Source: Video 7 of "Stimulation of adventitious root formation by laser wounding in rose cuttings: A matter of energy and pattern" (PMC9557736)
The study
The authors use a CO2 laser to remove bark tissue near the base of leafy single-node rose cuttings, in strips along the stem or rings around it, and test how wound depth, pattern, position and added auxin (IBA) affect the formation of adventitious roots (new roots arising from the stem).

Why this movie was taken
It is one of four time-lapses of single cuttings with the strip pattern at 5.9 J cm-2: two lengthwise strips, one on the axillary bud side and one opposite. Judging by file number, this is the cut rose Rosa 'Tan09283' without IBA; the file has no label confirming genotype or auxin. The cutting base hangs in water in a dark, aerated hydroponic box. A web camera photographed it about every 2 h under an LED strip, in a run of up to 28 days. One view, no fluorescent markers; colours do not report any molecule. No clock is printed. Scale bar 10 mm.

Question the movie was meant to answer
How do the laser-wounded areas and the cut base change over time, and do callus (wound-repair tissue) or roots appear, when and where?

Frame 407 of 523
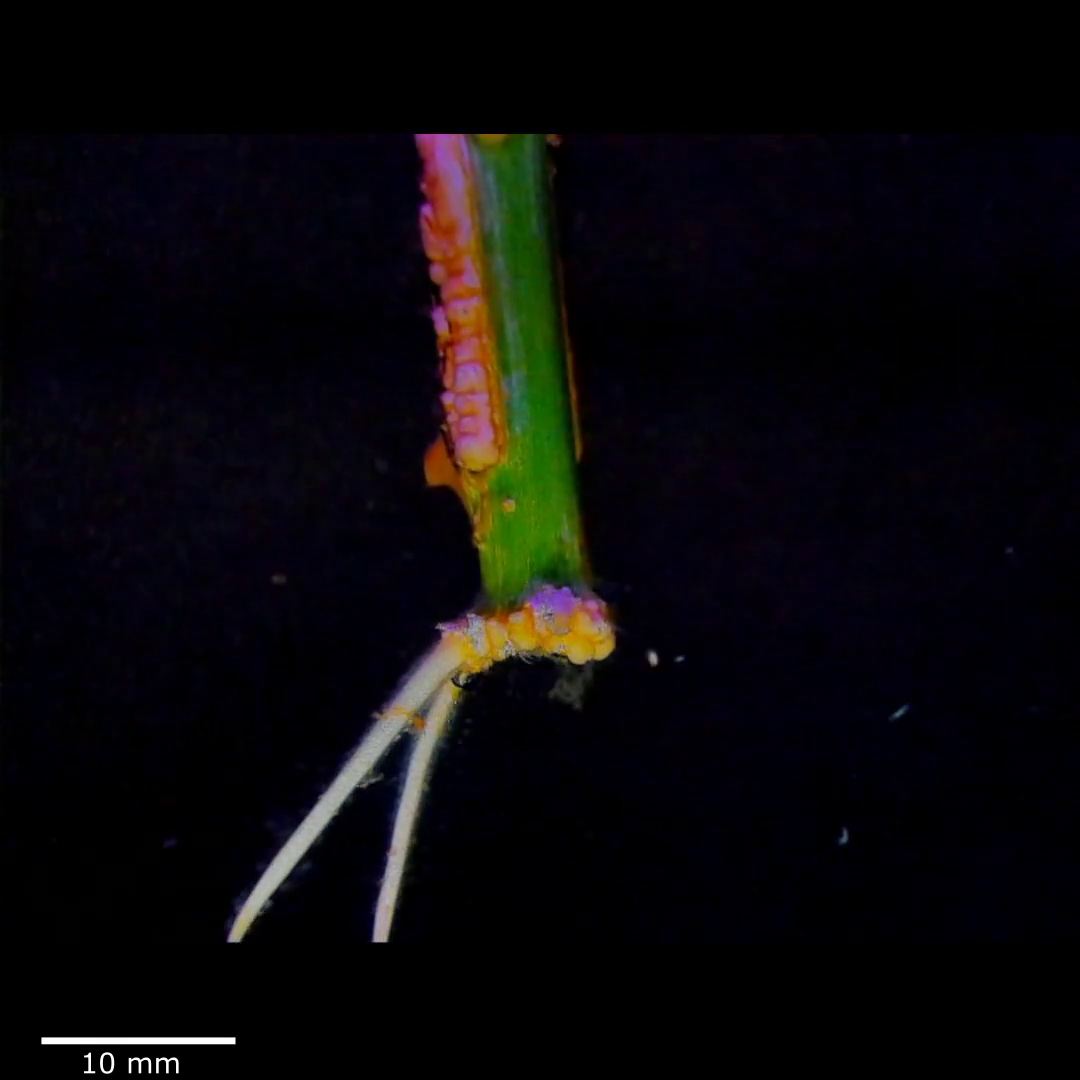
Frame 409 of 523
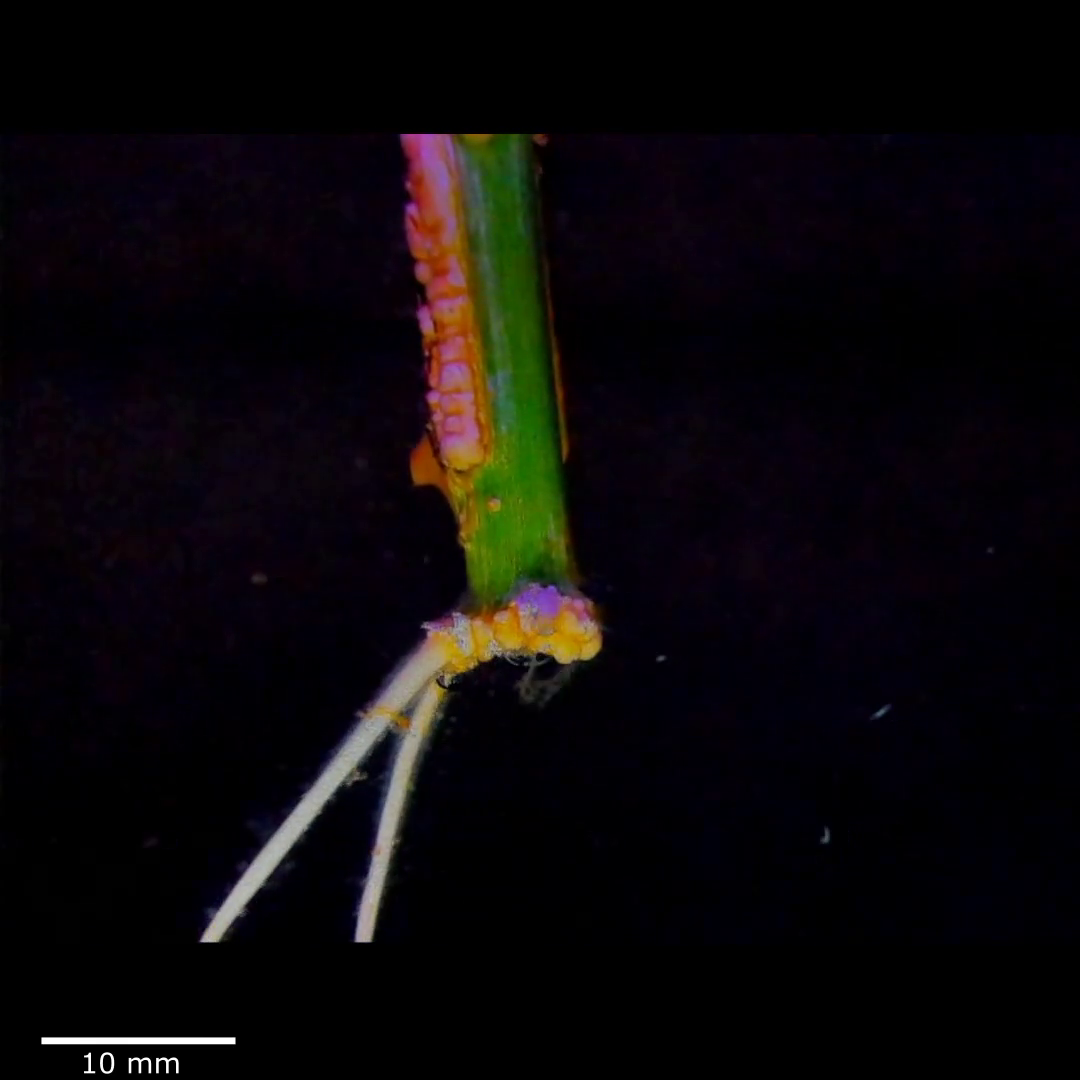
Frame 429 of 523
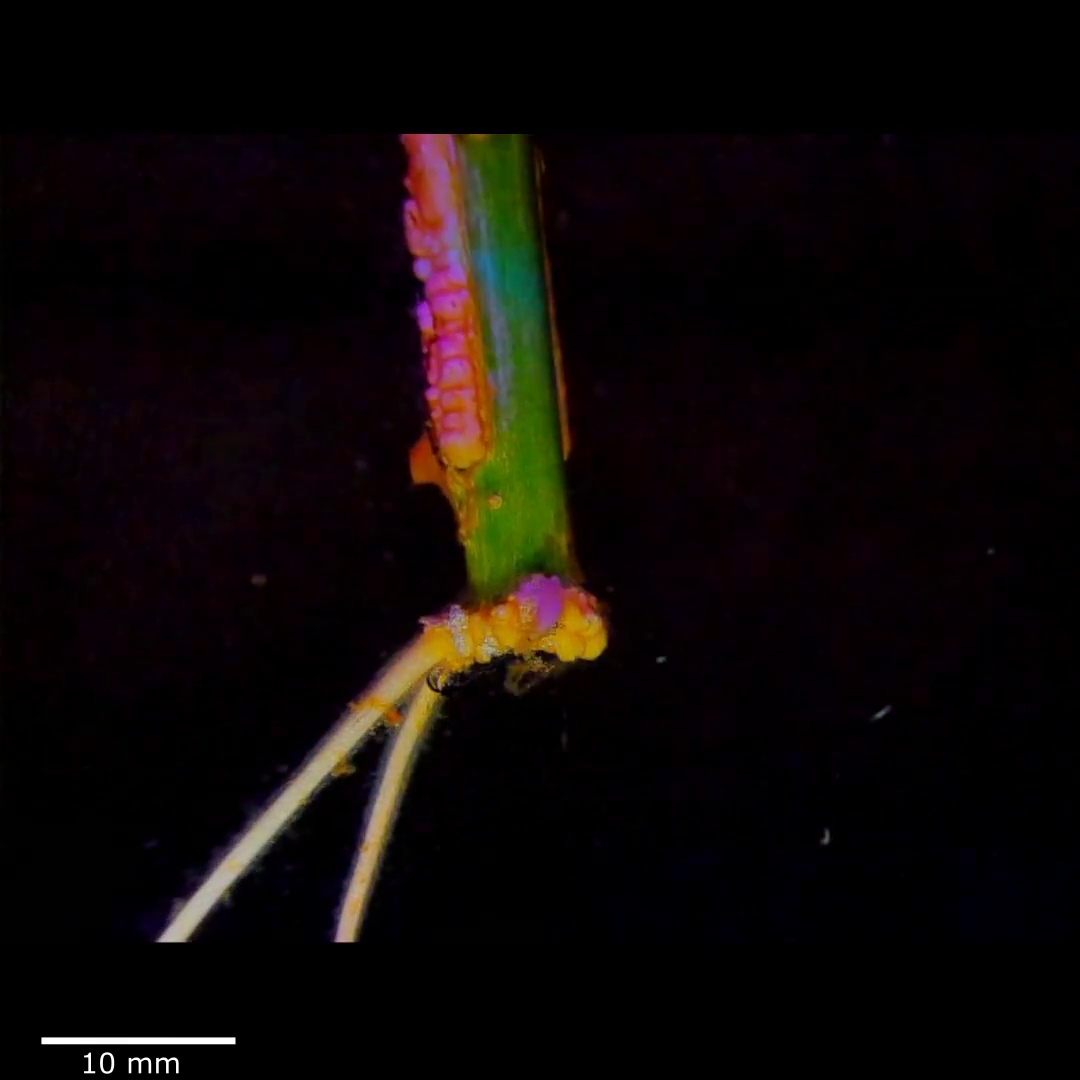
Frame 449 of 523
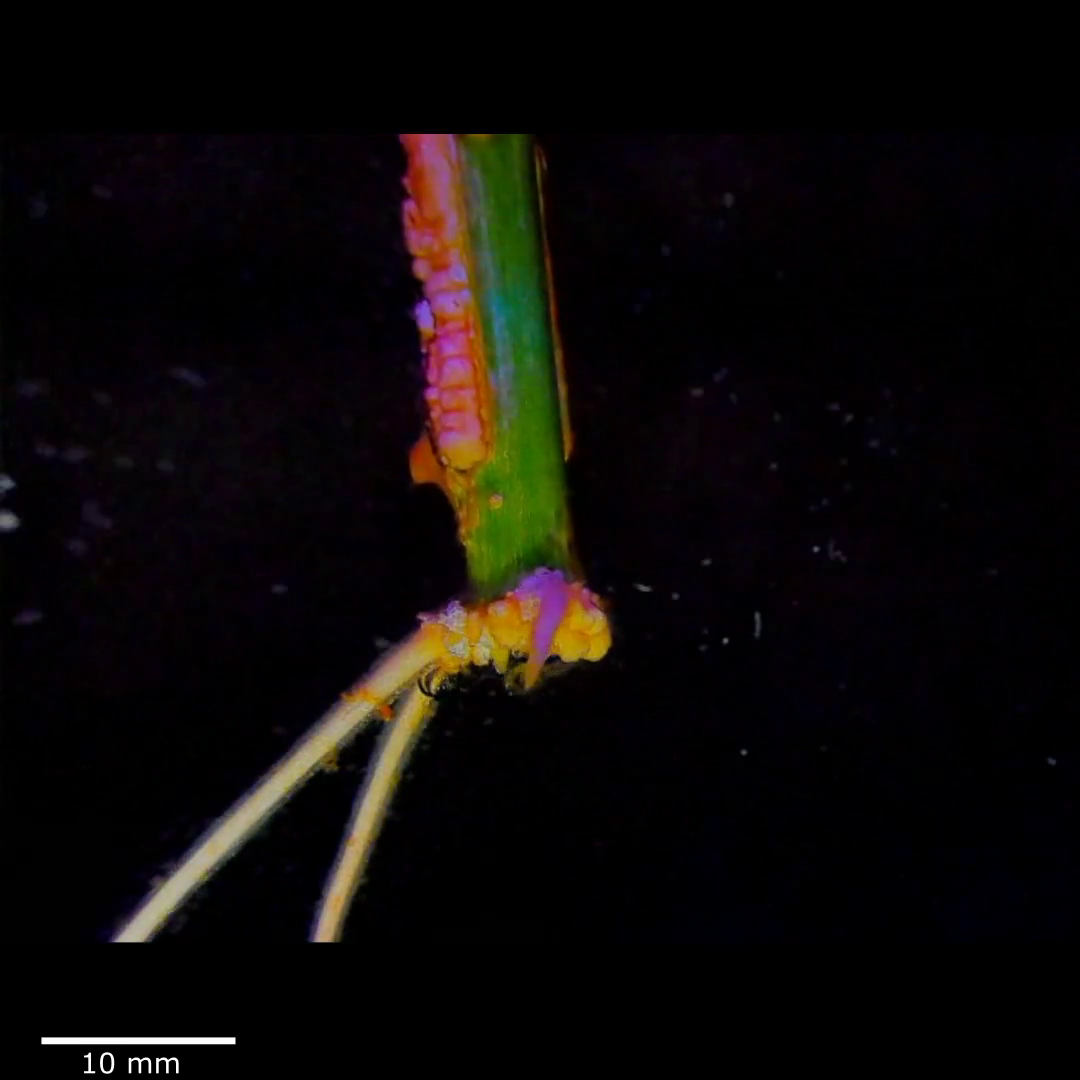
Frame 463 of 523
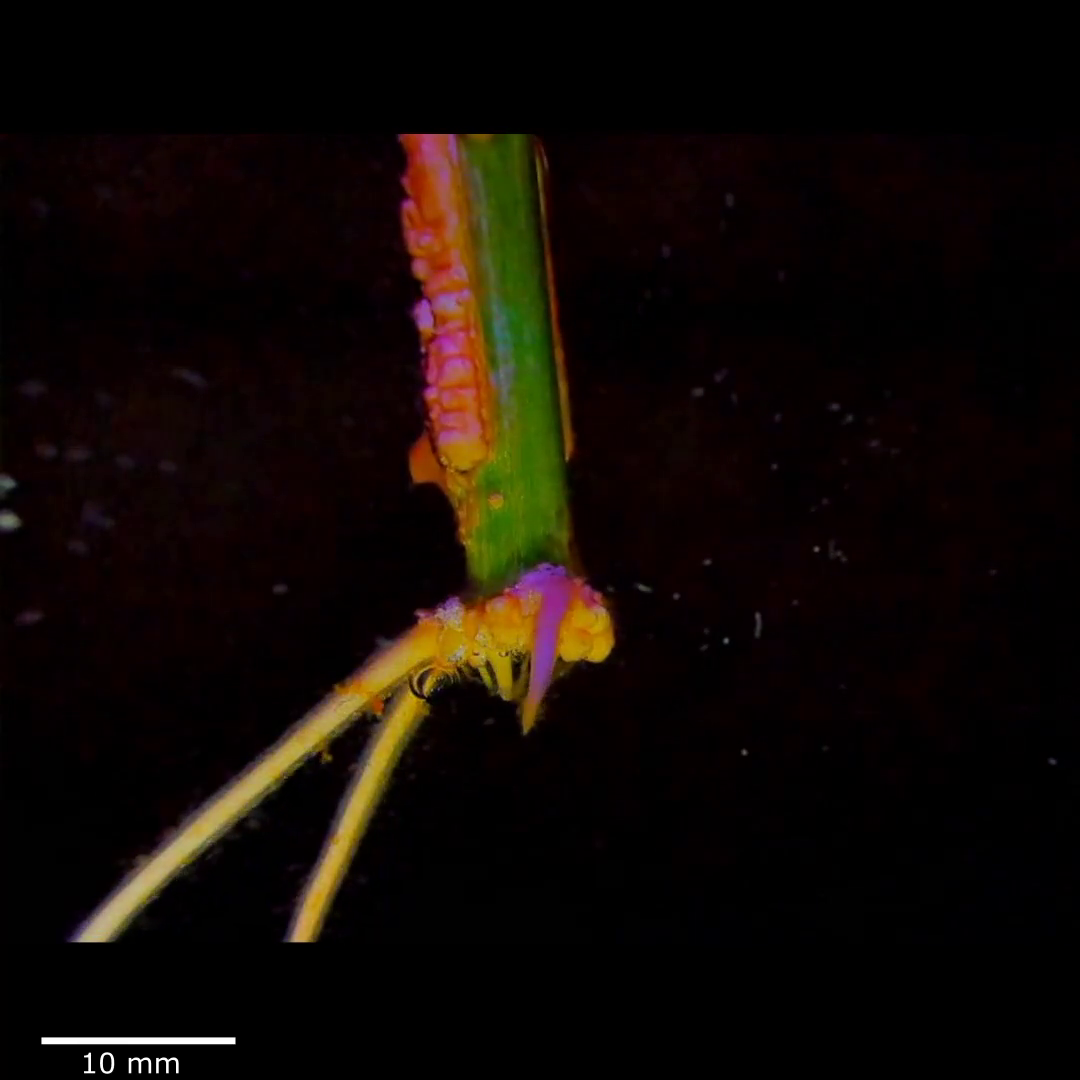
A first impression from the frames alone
Established roots pivot outward as whole shafts while the stem stays still. Seen: after their tips leave view, both first roots keep rotating about their bases. The thicker one becomes about 20 degrees more horizontal by the end, and attached fragments are carried with it in proportion to their distance from the base. The neighbouring root, which comes from the other side, also shifts in the late frames. Known: gravity bending occurs in the growth zone near the tip, so a tilt of the mature shaft is not ordinary gravitropism. Inference: hidden tips may push on the box floor or on tangled roots as they extend, so continued growth levers the shafts outward. Alternatively, gas-filled cortical spaces may make long oblique roots buoyant. Either would feel little leverage on the nearly vertical fourth root, which stays on course. Callus swelling at the shared base is weaker as a cause, because the neighbouring root also shifts.

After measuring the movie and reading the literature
Established rose roots slowly swing outward
On one rose cutting the two oldest new roots slowly swing outward as nearly straight shafts by about 16-20 degrees while the stem stays almost still and the callus at their base shifts with them; what drives the swing is not settled.

What drives this movement could not be tested: no movie shows whole roots in open water, and the roots were neither cut nor sectioned. The movement itself is real on one cutting. Both established roots, 2 of 2, swing outward: the thick one from 38 to 54 degrees from vertical and the thin one from 13 to 32.5 between frames 410 and 512. All stretches of the thick shaft turn, and a line between two marks turns about 17 degrees at nearly constant length. A second, looser fragment gave only 3.9 degrees by frame 463, where the shaft had turned about 10. A stem wart moves only a few pixels, though 3-4 degrees of stem tilt are not excluded.

Three details change the first reader's account. Turning begins before frame 407: the marked line gains 2.6 degrees between 388 and 394, when the tips are still in the picture or just at its edge, though 1.9 of these come in a single step that may be a time gap. The base is not a fixed hinge: callus at the root origin shifts about 1.2 mm and the opposite lobe spreads. The fourth root turns about 10 degrees, while a further root does not turn.

A mix of callus growth and hidden tip contact fits best, but only at about 40%. Timing speaks against callus as the leader: the opposite lobe was spreading at least as fast before the main pivot, and the callus patch moved only about 3 px while the root turned its first 4 degrees. A root levered from its tip could drag soft callus. Tip contact alone, about 35%, is supported by the neighbouring root, whose tip runs almost level near the picture bottom as its shaft lifts, and opposed by the early turning. Flotation is unlikely on a rough estimate from published root stiffness and measured widths.

Repeats are thin. In Video 6 the one root that could be measured turns about 5 degrees. In Video 8 the root examined, with its tip in view, does not level out. Video 5 has no roots.

The source text found by keyword gives when and where roots appear, and Figure 6C shows splayed roots as an end state; Images 1 to 4 and several figures were not opened. The nearest opened paper bends poplar roots against a sensor near the tip. I found no report of established cutting roots re-aimed as a whole, but searches were few, and an ordinary mechanical cause is likely.

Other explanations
Hidden tip contact alone (about 35%). For: most of the turn (about 17 of about 21 degrees since 388) follows the tips leaving view; the neighbour's level-running tip; callus does not lead. Against: 1.9 degrees by 391 and 2.6 by 394, with root 2's tip only just reaching the picture edge and root 1's tip visible and unbent. After root 2's tip left, its own mark line stayed flat, 24.4 to 24.5 degrees from 394 to 409, while root 1 went on turning, which does not fit root 2 pushing root 1. Contact with the front or back wall cannot be seen.
Rotation in depth, small stem tilt or disturbance (about 12%). The wart excludes a large stem twist. Turning toward the camera cannot be measured in one view; steps at 388-391 and 514-517 could be gaps or disturbances.
Uneven growth near the root base (about 8%). Root 1 reached only about 9 mm beyond the fragment at onset.
Buoyancy of roots or of a gas bubble at the crotch (about 5%). For: the bubble grows while the roots turn, and root 1 turns most slowly in 499-512 when the bubble has shrunk. Against: order-of-magnitude estimate with poplar stiffness of 32 MPa and 1.1-1.5 mm roots puts the needed moment roughly a thousandfold above flotation, unless callus creeps.
Camera or splice artefact: rejected for the whole pivot, because marks on the same cutting move relative to one another.

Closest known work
Nearest opened: PMC5066484 (by keyword), poplar cutting roots in solution growing against a force sensor. Same: a root tip on an obstacle loads and bends its root. Differs: tip kept from slipping, bending close to the tip, no whole-shaft pivot at a callus base. Left as new: only the description of a slow whole-shaft pivot of established roots together with their callus.
PMC10983651 (opened by keyword): 3D time-lapse of roots in hydroponics, about tip oscillation; passages seen do not treat mature-shaft pivoting.
PMC9557736 (source, opened): basal callus and splayed roots, no motion.
Abstract only: PMC6288823, root angle set by tip decisions including impediments; PMC11350080, MRI of rose cuttings during rooting.

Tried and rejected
A single hinge point: patch and fragment gave a centre near the cut face (489,564), a second mark pair gave a different centre and only 3.9 degrees, so no hinge is claimed. A floor line in background brightness was not found, which is not informative in black frames. My first exit times used my own crop at y=900 and were corrected to y about 942. The right root of Video 6 could not be fitted. Root 2 after frame 512 was dropped for overlap.

